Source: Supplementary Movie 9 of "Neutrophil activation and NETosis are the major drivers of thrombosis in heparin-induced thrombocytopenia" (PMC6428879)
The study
The authors study heparin-induced thrombocytopenia (HIT), an immune reaction in which patients' IgG binds complexes of heparin and platelet factor 4 (PF4). They expose human blood cells, and mice, to these immune complexes and examine neutrophils, platelets and DNA.

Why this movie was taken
It belongs to a live confocal series in static conditions (no flow), comparing purified human neutrophils with or without platelets, given HIT IgG or normal IgG, together with PF4 and heparin. The label in the frames reads "Neutrophils + Platelets + HIT IgG". Platelets were mixed with autologous neutrophils at 20:1. Blue is Hoechst 33342 (total DNA, so nuclei); green is Sytox Green (used to report extracellular DNA). The small red signal is probably platelets labelled with a CellTracker dye, but no colour key is given. Whether the platelets were stimulated before mixing is unclear. Single panel. The paper mentions imaging for up to about 5 h or more; no clock or scale bar is visible in the frames provided.

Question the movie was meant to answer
How, if at all, do the nuclei and the Sytox Green signal change over time in this condition?

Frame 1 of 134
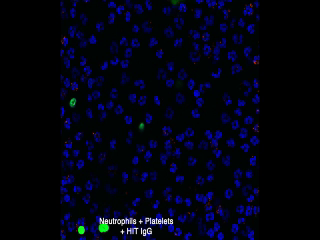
Human neutrophils, mixed with platelets from the same donor, are meeting complexes of PF4, heparin and HIT IgG. Both cell types carry FcγRIIA, a receptor for clustered IgG; from other work, its engagement activates platelets, which release more PF4 and expose P-selectin that binds PSGL-1 on neutrophils. Neutrophils receiving both signals may undergo NETosis: chromatin decondenses, the nuclear lobes merge, the envelope and plasma membrane fail, and DNA spills out. The two dyes test this: Hoechst enters living cells and marks every nucleus, whereas Sytox Green reaches DNA only once the membrane is breached or the DNA is outside. Sytox alone therefore cannot separate NETs from other death; the shape of the DNA must help.

At the start, nearly all the neutrophils are intact. Their nuclei are compact and segmented, many with lobes arranged in a ring or horseshoe, as in resting mature cells, and they exclude Sytox. Only a handful of cells are Sytox-positive, and their DNA is still mostly confined to compact, rounded bodies without strands or clouds, so they are probably cells damaged during isolation rather than NETs. Small puncta, probably labelled platelets, lie beside or over some nuclei, which suggests contact but does not prove adhesion. This is effectively the baseline.

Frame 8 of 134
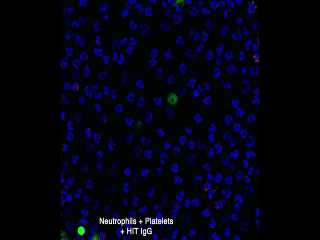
The neutrophils are alive and motile but have not begun releasing DNA in any numbers. Neighbouring nuclei change places by different amounts and in different directions while a few stay put, so the cells are probably crawling rather than drifting together. Almost all nuclei keep separate lobes or open rings and exclude Sytox, so chromatin is still condensed and membranes intact; in other work, NETosis needs time for histone modification and nuclear breakdown before lysis.

Several platelet-like puncta remain beside or over nuclei as the cells rearrange, which strengthens the case for adhesion, though labelled fragments taken up by neutrophils would look similar.

The Sytox-positive cells stay few. One that was barely visible at the start brightens into a slightly enlarged ring, while others fade or leave view. The bright ring could be loosening chromatin in a leaky cell, but it may simply have moved into the focal plane. No strands or clouds are visible.

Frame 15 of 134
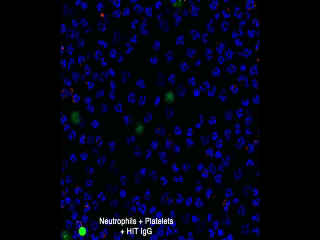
No further neutrophil has clearly become permeable; instead, two that were already leaky at the start come back into view with their DNA looking looser. The cell near the middle was compact and intensely Sytox-bright at the start, dimmed to a faint smudge, and is now a broad, rounded body whose similar total signal covers about two-thirds more area. At the left, a Sytox-positive haze appears and sharpens into a ring close to where a compact, bright cell lay at the start, so it is probably that cell rather than a newly dying one. Condensed chromatin loosening inside dead cells would look like this, but so would cells tipping as they pass through the focal plane, which their fading and return suggest. The long-standing compact, intensely Sytox-bright body has barely changed, as expected for condensed DNA in an already dead cell.

The Sytox-positive ring has kept its size but lost its central hole and dimmed, so its lobes may be merging as chromatin spreads, though a tilt or focus change could do the same. Nothing yet extends as strands, so any DNA exposure is still within the cell's outline.

Most neutrophils still exclude Sytox, stay lobed and keep rearranging. Platelet-like puncta remain clustered on only some of them, and those cells are not visibly the ones that have become permeable.

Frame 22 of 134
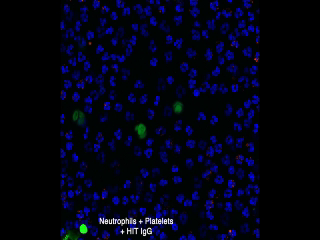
The system is still in its lag phase: the few permeable neutrophils change, but no wave of DNA release has begun. The dim Sytox-positive cell near the middle of the field brightens steadily into a larger, lumpy body, showing a ring midway through the interval. More dye is probably reaching its DNA as the membrane fails further and chromatin loosens, although rising into focus could contribute. Its visible ring and lumps suggest that nuclear structure has not fully dissolved.

The neighbouring Sytox-positive cell shifts by about a nuclear width while several nearby nuclei hardly move. A cell with a breached membrane should not be able to crawl, so motile neighbours probably push or roll it. Such tumbling weakens my earlier suggestion of merging lobes, as another permeable cell again shows an open ring.

Almost all other neutrophils stay lobed, motile and Sytox-negative, including those carrying platelet-like puncta, so contact has not yet led to visible lysis. No DNA strands are clear.

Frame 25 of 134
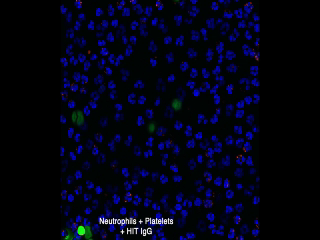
The neutrophil population is still in its lag phase, and the few permeable cells are being moved about rather than advancing toward DNA release. The large, lumpy Sytox-positive body near the middle of the field is gone; a much smaller, dimmer oval lies about one nuclear width away, probably the same cell. Decondensed chromatin would not repack this quickly, so the dead cell has more likely been nudged, tipped or lifted partly out of the focal plane by crawling neighbours. This corrects my last note: its brightening was probably largely a focus change and is poor evidence for progressive chromatin loosening.

The permeable cell at the left keeps two smooth, swollen-looking parts, either lobes of one nucleus or two touching cells. Another Sytox-positive body now sits beside the compact, bright dead cell, but it could be newly permeable or simply displaced.

Almost all other neutrophils, including those with platelet-like puncta, rearrange while remaining lobed and Sytox-negative. No DNA strands are clear.

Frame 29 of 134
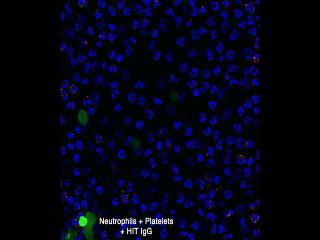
The first plausible release of DNA beyond a cell's own outline now appears, in one cell at the edge of the field, while the population remains in its lag phase. Beside the compact, Sytox-bright dead cell, the Sytox-positive body noted last time has become a smooth, lobe-free cloud several nuclear widths long. Fully decondensed chromatin spilling from a ruptured neutrophil would look like this, so it is a candidate NET. However, its bright neighbour also shifted about one nuclear width in the same direction, so part of the cloud may have been carried in from outside the field. The change arrives in a single step after repeated images, so its speed cannot be judged.

The other permeable cells show no such spread. The left one now forms a single oval, and two near the middle fade to hazy patches, probably through tumbling or leaving focus. Most neutrophils, including those bearing platelet-like puncta, still rearrange, keep their lobes and exclude Sytox.

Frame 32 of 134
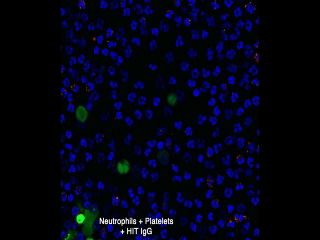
A second neutrophil may now be starting the NET pathway while most of the population stays in its lag phase. Below the centre of the field, a dim nucleus that has barely moved becomes a smooth, swollen disc with weak Sytox signal over its Hoechst signal. This fits lobes merging as chromatin decondenses, with dye just beginning to enter through a failing membrane, although its dimness means focus could contribute.

The cloud beside the compact dead cell persists and now sends a faint wisp past it, while the dead cell shifts slightly away. This strengthens the case that it is spilled DNA, probably a NET.

A bright, rounded, cleft Sytox-positive body appears several nuclear widths from where a hazy one vanished; it could be that cell displaced or a newly permeable one. Its cleft suggests swollen lobes not yet fully merged. The other two permeable cells stay compact in outline, and most neutrophils, including those with platelet-like puncta, remain lobed and Sytox-negative.

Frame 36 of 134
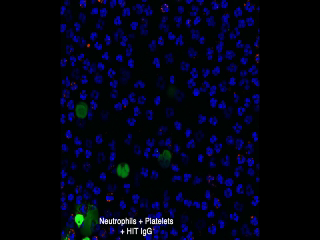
A few permeable neutrophils keep changing, but the population has not begun releasing DNA together. Below the centre, a brighter, lobed Sytox-positive body now overlaps the upper edge of the weakly Sytox-positive swollen disc, which is otherwise little changed. Dye entering one breached cell should spread through all its chromatin, so the lobed body is probably a second permeable neutrophil, pushed against the disc or newly leaky. The disc therefore remains only a candidate for NETosis.

The cleft cell nearby has rounded up and its cleft has narrowed, as expected if swollen lobes are merging, although tumbling could hide the gap. The left permeable cell stays a smooth oval with a faint inner rim, its DNA still contained.

The cloud beside the dead cell persists without clear growth, which supports spilled DNA but not continuing release. Most neutrophils, including those with platelet-like puncta, rearrange while staying lobed and Sytox-negative.

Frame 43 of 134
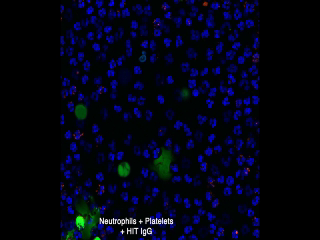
A neutrophil now appears to release its chromatin within view, the clearest candidate NET so far. Below the centre, the swollen disc and lobed body first become one strongly Sytox-positive, creased mass, then spread into a fuzzy cloud several nuclear widths long, indented around neighbouring nuclei. Swelling, dye entry and then spreading in place fit NETosis better than drift or simple leakage. My two-cell reading is now uncertain: both parts may have been one unevenly permeable nucleus.

The cloud beside the dead cell becomes more ragged and branched, perhaps as crawling neighbours stretch the DNA. The left permeable cell loses its inner rim, consistent with further chromatin loosening, but stays contained, as does the cleft cell.

In the upper field, a dim, smooth disc stains with Hoechst but not visibly Sytox, so it may be decondensing before its membrane fails. Nearby, a small ring with a bud carries both dyes; its compact, rounded parts suggest another form of death. Most neutrophils remain lobed and Sytox-negative.

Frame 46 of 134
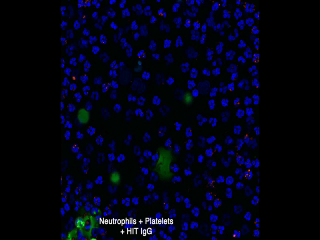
More neutrophils now appear to be entering the chromatin-decondensation stage before their membranes fail. In the upper field, the dim, smooth Hoechst-stained disc persists in place, and two similar discs appear where smaller lobed or ring-shaped nuclei lay. All three are wider than normal nuclei and still exclude Sytox. Their dimness fits the same DNA spread through a larger volume. Persistence of the first disc argues against a passing focus change, but the new pair need following. If they later take up Sytox, that order would support NETosis over simple leakage.

The cloud beside the dead cell is now a bright, branching mesh with gaps around intact nuclei, the most NET-like DNA so far; crawling neighbours probably stretch and part it. The compact body there is now a dimmer ring, perhaps tipped or replaced by another cell. The cloud below the centre stays anchored without growing, so its release has probably paused. The cleft cell, displaced and blurred, and the left cell both stay contained.

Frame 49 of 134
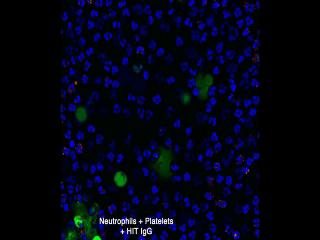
A neutrophil now follows the order expected of NETosis: chromatin swells first, the membrane fails next, and DNA then spreads. In the upper field, one of the three smooth, Hoechst-stained discs has become Sytox-positive and extends beyond its former outline as a lobed cloud between intact nuclei. Its Hoechst signal is largely lost, probably because Sytox displaces or quenches it. This supports my reading of the discs as pre-lytic NETosis and argues against simple leakage, although the few images cannot time the rupture. The other two discs stay in place, swollen and Sytox-negative, so cells reach lysis at different times.

The cleft cell returns as a sharp, bright, creased oval, so its earlier blur was probably focus; its DNA remains contained. The small dual-stained nucleus is now several compact, rounded pieces, more like apoptotic fragmentation than NETosis. The cloud below the centre barely changes, while the mesh beside the dead cell rearranges, with a smoother patch now among its strands. Most neutrophils remain lobed and Sytox-negative.

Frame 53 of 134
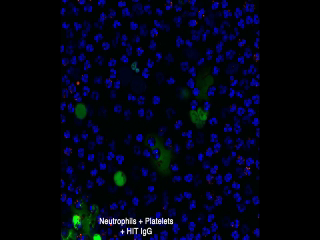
Another neutrophil has lost its membrane barrier, and DNA already released is being reshaped by living cells. Just below the upper-field cloud, where a dim, lobed nucleus lay, a bright, folded Sytox-positive body now spans about two nuclear widths. Its chromatin has probably swollen, but its persisting lobes and creases suggest that the membrane failed before they fully merged, unlike the smooth-disc sequence. A cell pushed in from elsewhere remains possible.

The cloud below the centre now reaches upward, forming thin rims around two lobed, Sytox-negative nuclei. The dark gap around each nucleus is probably the body of an intact neutrophil displacing the DNA. Because the cloud's lower end has drawn in, crawling cells probably stretched existing DNA rather than more being released. The upper cloud fades within a similar outline, consistent with thinning or a focus shift; bleaching alone is unlikely because the contained cells stay bright.

The two remaining discs are still swollen and Sytox-negative, showing that this stage can persist. Most neutrophils stay lobed and intact.

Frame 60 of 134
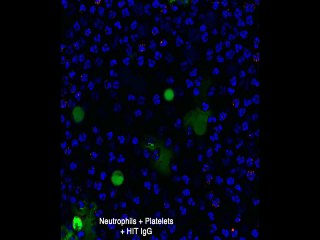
Chromatin keeps loosening after the membrane fails: the folded Sytox-positive neutrophil loses its creases, its lobes blend, and its DNA spreads into a smooth, dimmer cloud about twice as wide. This modifies my last note, because early permeability did not stop its lobes merging; it now looks like a NET.

More cells are probably entering the pre-lytic stage. Several dim, broad, Sytox-negative discs now lie in the upper right field, some where smaller or lobed nuclei were, while the original pair persists. Ragged Sytox signal also appears at the top edge, but its source is out of view.

The older upper cloud has almost vanished, by thinning or leaving focus. In the cloud below the centre, bright short strands form against an enclosed, intact nucleus, probably DNA gathered by that crawling neutrophil. A compact Sytox-positive oval now sits near the middle, probably the hazy cell brought into focus, its DNA contained like that of the left and cleft cells. Most neutrophils remain lobed and Sytox-negative.

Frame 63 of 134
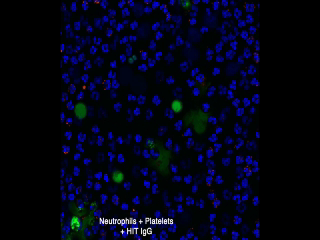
Living neutrophils now appear to be collecting released DNA, while no new cell has clearly ruptured. In the cloud below the centre, the bright strands against the enclosed nucleus have become a cluster of Sytox-positive specks over it, and the DNA linking them to the main cloud has faded. That nucleus remains lobed and Hoechst-stained, so the cell is probably intact and is gathering, or perhaps ingesting, DNA fragments; surface binding and uptake look alike here. Similar specks surround a nucleus in the mesh beside the dead cell.

The newer cloud right of centre dims without spreading, so its release has probably paused as its DNA thins or drifts out of focus. The upper right discs and the original pair stay in place, swollen and Sytox-negative, supporting a lasting pre-lytic stage. The dual-stained fragments reappear as compact, rounded pieces, still more like apoptosis. The central oval has been displaced more than a nuclear width with its DNA contained, as expected for a dead cell pushed by neighbours.

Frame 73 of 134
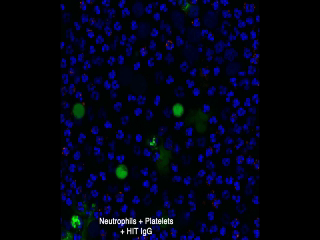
More neutrophils appear to be decondensing their chromatin while their membranes still hold, and living cells keep remodelling DNA already released. In the upper field, additional broad, dim, Sytox-negative discs appear, including two near the ragged Sytox signal at the top edge. In the upper right, one nucleus is wider and dimmer but still lobed, a possible intermediate before its lobes merge, although focus could contribute. The original pair persists, so this stage can last.

The specks over the enclosed nucleus brighten and coalesce into short clumps while the adjoining cloud narrows and dims. This supports a neutrophil gathering DNA, but does not show whether it has ingested any. The mesh beside the dead cell loses much of its smooth patch, leaving strands that are probably being pulled thin by crawling neighbours.

The cleft cell blurs, then returns bright and displaced, so this was focus rather than release; its DNA remains contained. The dual-stained fragments sharpen, then nearly vanish, probably by leaving focus. No new rupture is clear, and most neutrophils stay lobed and Sytox-negative.

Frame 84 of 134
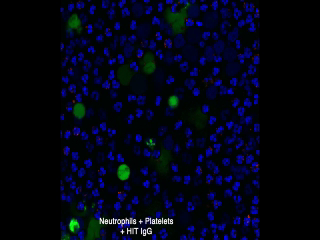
Membrane failure is now catching up with chromatin swelling: several neutrophils become permeable in quick succession, the busiest stretch so far. Three smooth Hoechst-stained discs turn Sytox-positive in place: first one of the original pair and one beside the mesh, then one near the top edge. The first two stay close to their former outlines, while the top one extends as a ragged cloud between intact nuclei. This strengthens the swelling-then-lysis order of NETosis and shows that a disc can wait a long time before rupture; the other original disc is still waiting.

At the upper left, and just above the original pair, folded Sytox-positive nuclei appear, then lose their creases and broaden. Here, dye probably entered before the lobes had fully merged, as in the earlier folded cell.

More dim discs crowd the upper right, so further cells are probably approaching lysis. The older clouds fade, while the left and cleft cells keep their DNA contained. Most neutrophils, including those with platelet-like puncta, remain lobed and Sytox-negative.

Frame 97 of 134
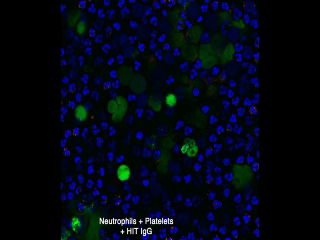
Neutrophil lysis is now spreading through the upper right group of swollen nuclei, whose long wait ends cell by cell. Several of those smooth discs become Sytox-positive in place, one first, then neighbours, then two broad lobed bodies, as expected when membranes fail around chromatin that has already decondensed. The last of the original pair slowly takes up a little Sytox while keeping its outline and Hoechst signal. A disc above the old central cloud turns Sytox-positive too, then merges with it and dims.

Two cells, left of centre and at lower right, run the whole course within this interval. Each nucleus loses its lobes, widens into a smooth Hoechst-stained disc, and then gives a broad Sytox-positive body, the left one in three parts. The left disc waits only about two images before lysis, far less than the original pair, so the sealed stage varies greatly between cells. Neighbouring lysis could reflect shared immune-complex or platelet exposure, or signals from released chromatin; the movie cannot separate these.

Right of centre, by contrast, a cluster of Sytox-rimmed lobes appears where nuclei were still lobed: a nucleus just taking up dye, or apoptotic fragments. The DNA clumps over the enclosed nucleus break into dim specks, possibly through digestion or loss of focus. Most neutrophils remain lobed and Sytox-negative, but they now rearrange little: about two-thirds hold their place from one image to the next, against about a fifth at the start.

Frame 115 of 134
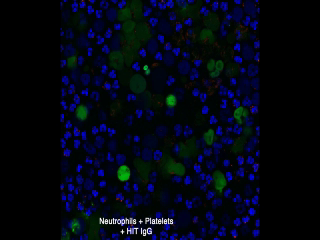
Neutrophils now lyse throughout the field, and two routes converge on spread DNA. Beside the cleft cell, one nucleus goes from lobed to a smooth Hoechst-stained disc, turns Sytox-positive, then thins into a ragged cloud: again the swelling-then-lysis order of NETosis within one cell.

Other cells admit dye while still lobed. The Sytox-rimmed cluster right of centre fills in, loses its creases and spreads into a dim cloud, so it was a nucleus taking up dye, not apoptotic fragments. Newly rimmed nuclei at the top and lower right follow part or all of this course, and others at the right are just starting. Sytox probably reaches peripheral chromatin first.

Platelet-like puncta change their company. Until now they lay mostly beside or over nuclei; now about 60% lie on sites where neutrophils have already lysed, against under 40% expected by chance, and their link to nuclei weakens. They dot the site of the nearly vanished three-part body and the faded upper right clouds. Platelets may bind the DNA, as in other work, or simply remain after the neutrophils that carried them lyse.

The last original disc gains dye only slowly and stays contained, keeping its Hoechst signal, so dye entry need not bring prompt spreading. Many neutrophils remain lobed and intact.

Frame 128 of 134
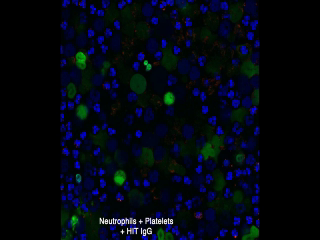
Neutrophils keep lysing one by one along both routes, faster than early on but without synchrony. Two smooth Hoechst-stained discs, one right of the original disc and one below the centre, turn Sytox-positive in place, as expected when membranes fail around already decondensed chromatin.

Other nuclei admit dye while still lobed. The Sytox-rimmed three-part nucleus at upper right fills, loses its lobes and fades into a dim cloud. Right of centre, another goes from first dye entry through a bright lobed body to a ragged cloud within this interval. At upper left, paired Sytox rims brighten and fill, supporting dye reaching peripheral chromatin first.

Older clouds fade by thinning, digestion or loss of focus, while platelet-like puncta collect over their sites. About 70–75% of puncta now lie where neutrophils lysed, against about half expected by chance, and they lie beside intact nuclei no more often than chance. This fits platelets held on residual DNA, or left behind by the cells that carried them. The last original disc keeps gaining dye slowly but remains contained, as do the left, central and cleft cells, so permeability alone does not ensure release. More dim discs are waiting, and many neutrophils remain lobed and Sytox-negative.

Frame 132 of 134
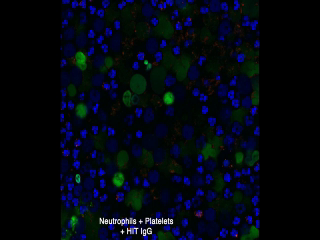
Neutrophil lysis continues along both routes to the end of the movie, so the supply of responding cells is not exhausted. Several swollen, Hoechst-stained discs admit Sytox: one of the adjoining pair right of the original disc becomes an elongated cloud against an older, fading one, while its partner stays sealed. A very wide, dim disc touching the original disc gains only faint Sytox. Another near the top gives a broader smooth cloud, as expected when DNA is already dispersed before the membrane fails.

Just below the original disc, a folded nucleus and a small ring newly admit dye, probably from the lobed nuclei there. At lower right, a Sytox-rimmed nucleus fills into a smooth oval while its lobed neighbour becomes rimmed, repeating the rim-to-fill order.

The original disc and the long-contained bright cells still hold their DNA, and many neutrophils remain lobed and Sytox-negative. The response is therefore progressive and asynchronous; attributing it to HIT IgG or platelets requires the control movies.

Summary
Human neutrophils met PF4–heparin–HIT IgG complexes alongside platelets. From other work, such complexes engage FcγRIIA on both cell types, and activated platelets further stimulate neutrophils (PMC10179321). The movie shows only the nuclear outcome. Times are frame numbers: there is no clock, and the 134 frames hold only 38 distinct images, each repeated for three or four frames or occasionally longer.

From frames 1 to about 25, nearly all neutrophils kept lobed nuclei, excluded Sytox and kept rearranging, probably by crawling. This movement then declined: about a fifth of lobed nuclei held their place between images at the start, about two-thirds by frames 80–100. The first candidate DNA release appeared at frame 29, at the field edge, and one within view by frame 43. From frame 39, and in growing numbers from frame 46, nuclei became wide, smooth, dim Hoechst-stained discs, as expected when chromatin decondenses behind an intact membrane. One had ruptured by frame 49, while others waited tens of frames. From frame 77 lysis became frequent and continued asynchronously to frame 132. Other cells admitted Sytox while still lobed, and many of these then lost their lobes and spread. Released DNA was reshaped, probably by living neighbours, and many clouds faded. Sharply lobed nuclei in view fell from about 170 (up to frame 84) to about 95 at the end, and many discs remained sealed.

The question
The movie answers it clearly for this condition. Nuclei change from compact and lobed (frame 1) to a mixture of lobed nuclei, smooth swollen discs and Sytox-positive bodies or clouds (frame 132). Sytox-positive bodies rise from a handful to about two dozen distinct ones, mostly after frame 77. Swelling, then dye entry, then spreading supports NETosis, best shown at frames 46–49, 84–97 and 97–115. However, Sytox also marks DNA inside leaky cells, so its signal is not all extracellular, and fading clouds make the final Sytox-positive area underestimate cumulative lysis. Some cells may have died otherwise: in other work, unstimulated neutrophils began to die spontaneously after about 3 h (PMC5423591).

The cause is less secure. The companion movie with platelets and normal IgG ends with only about three Sytox-positive bodies, which points to HIT IgG. But its Hoechst channel is the same recording as this one, image for image. Sytox-positive sites here are empty of bright nuclei, as they should be, whereas there they overlie nuclei at chance level, so the Hoechst images probably belong to this movie. The nuclei therefore provide no normal-IgG control for swelling. Neutrophils with HIT IgG but no platelets also contain many Sytox-positive bodies, already present when that movie starts, so this movie does not show that platelets are required.

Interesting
1. Swollen nuclei can stay sealed for very different times. One disc of the original pair waited from frame 39 to frame 77 (eleven image steps) and then lost its barrier within one; its neighbour admitted dye only gradually from about frame 87, still contained and Hoechst-stained at the end; others waited one or two images. In PMA-treated neutrophils, rupture followed full swelling by about half an hour, swelling was mainly passive, and smaller cells burst sooner (PMC6138659). The spread here may thus reflect cell size, membrane strength or a separate control. The delays are fairly certain; their cause is a guess. Tracking single cells with a membrane marker, while inhibiting PAD4, elastase or gasdermin D, could test this.

2. Some neutrophils admit dye while still lobed, often as a rim first, then swell and spread (frames 53–60, 97–128). This could be a second death route, or the same route with early leakage. Their nuclei were lobed one image earlier, so the order is moderately certain, though swelling between images could be missed. Z-stacks with citrullinated histone, lamin and membrane markers would help.

3. Platelet-like puncta change sites. Up to about frame 93, roughly 60–90% lay by nuclei (about 35% by chance); by frames 124–132, about three-quarters lay where neutrophils had lysed (about half by chance) and none of the excess by nuclei remained. Residual DNA may hold platelets and seed clot, or the puncta may be left by the lysed cells that carried them. The shift is fairly certain, its meaning is not, and the dye is only presumed. CD41 labelling, DNase treatment and adding fresh platelets late would separate these.

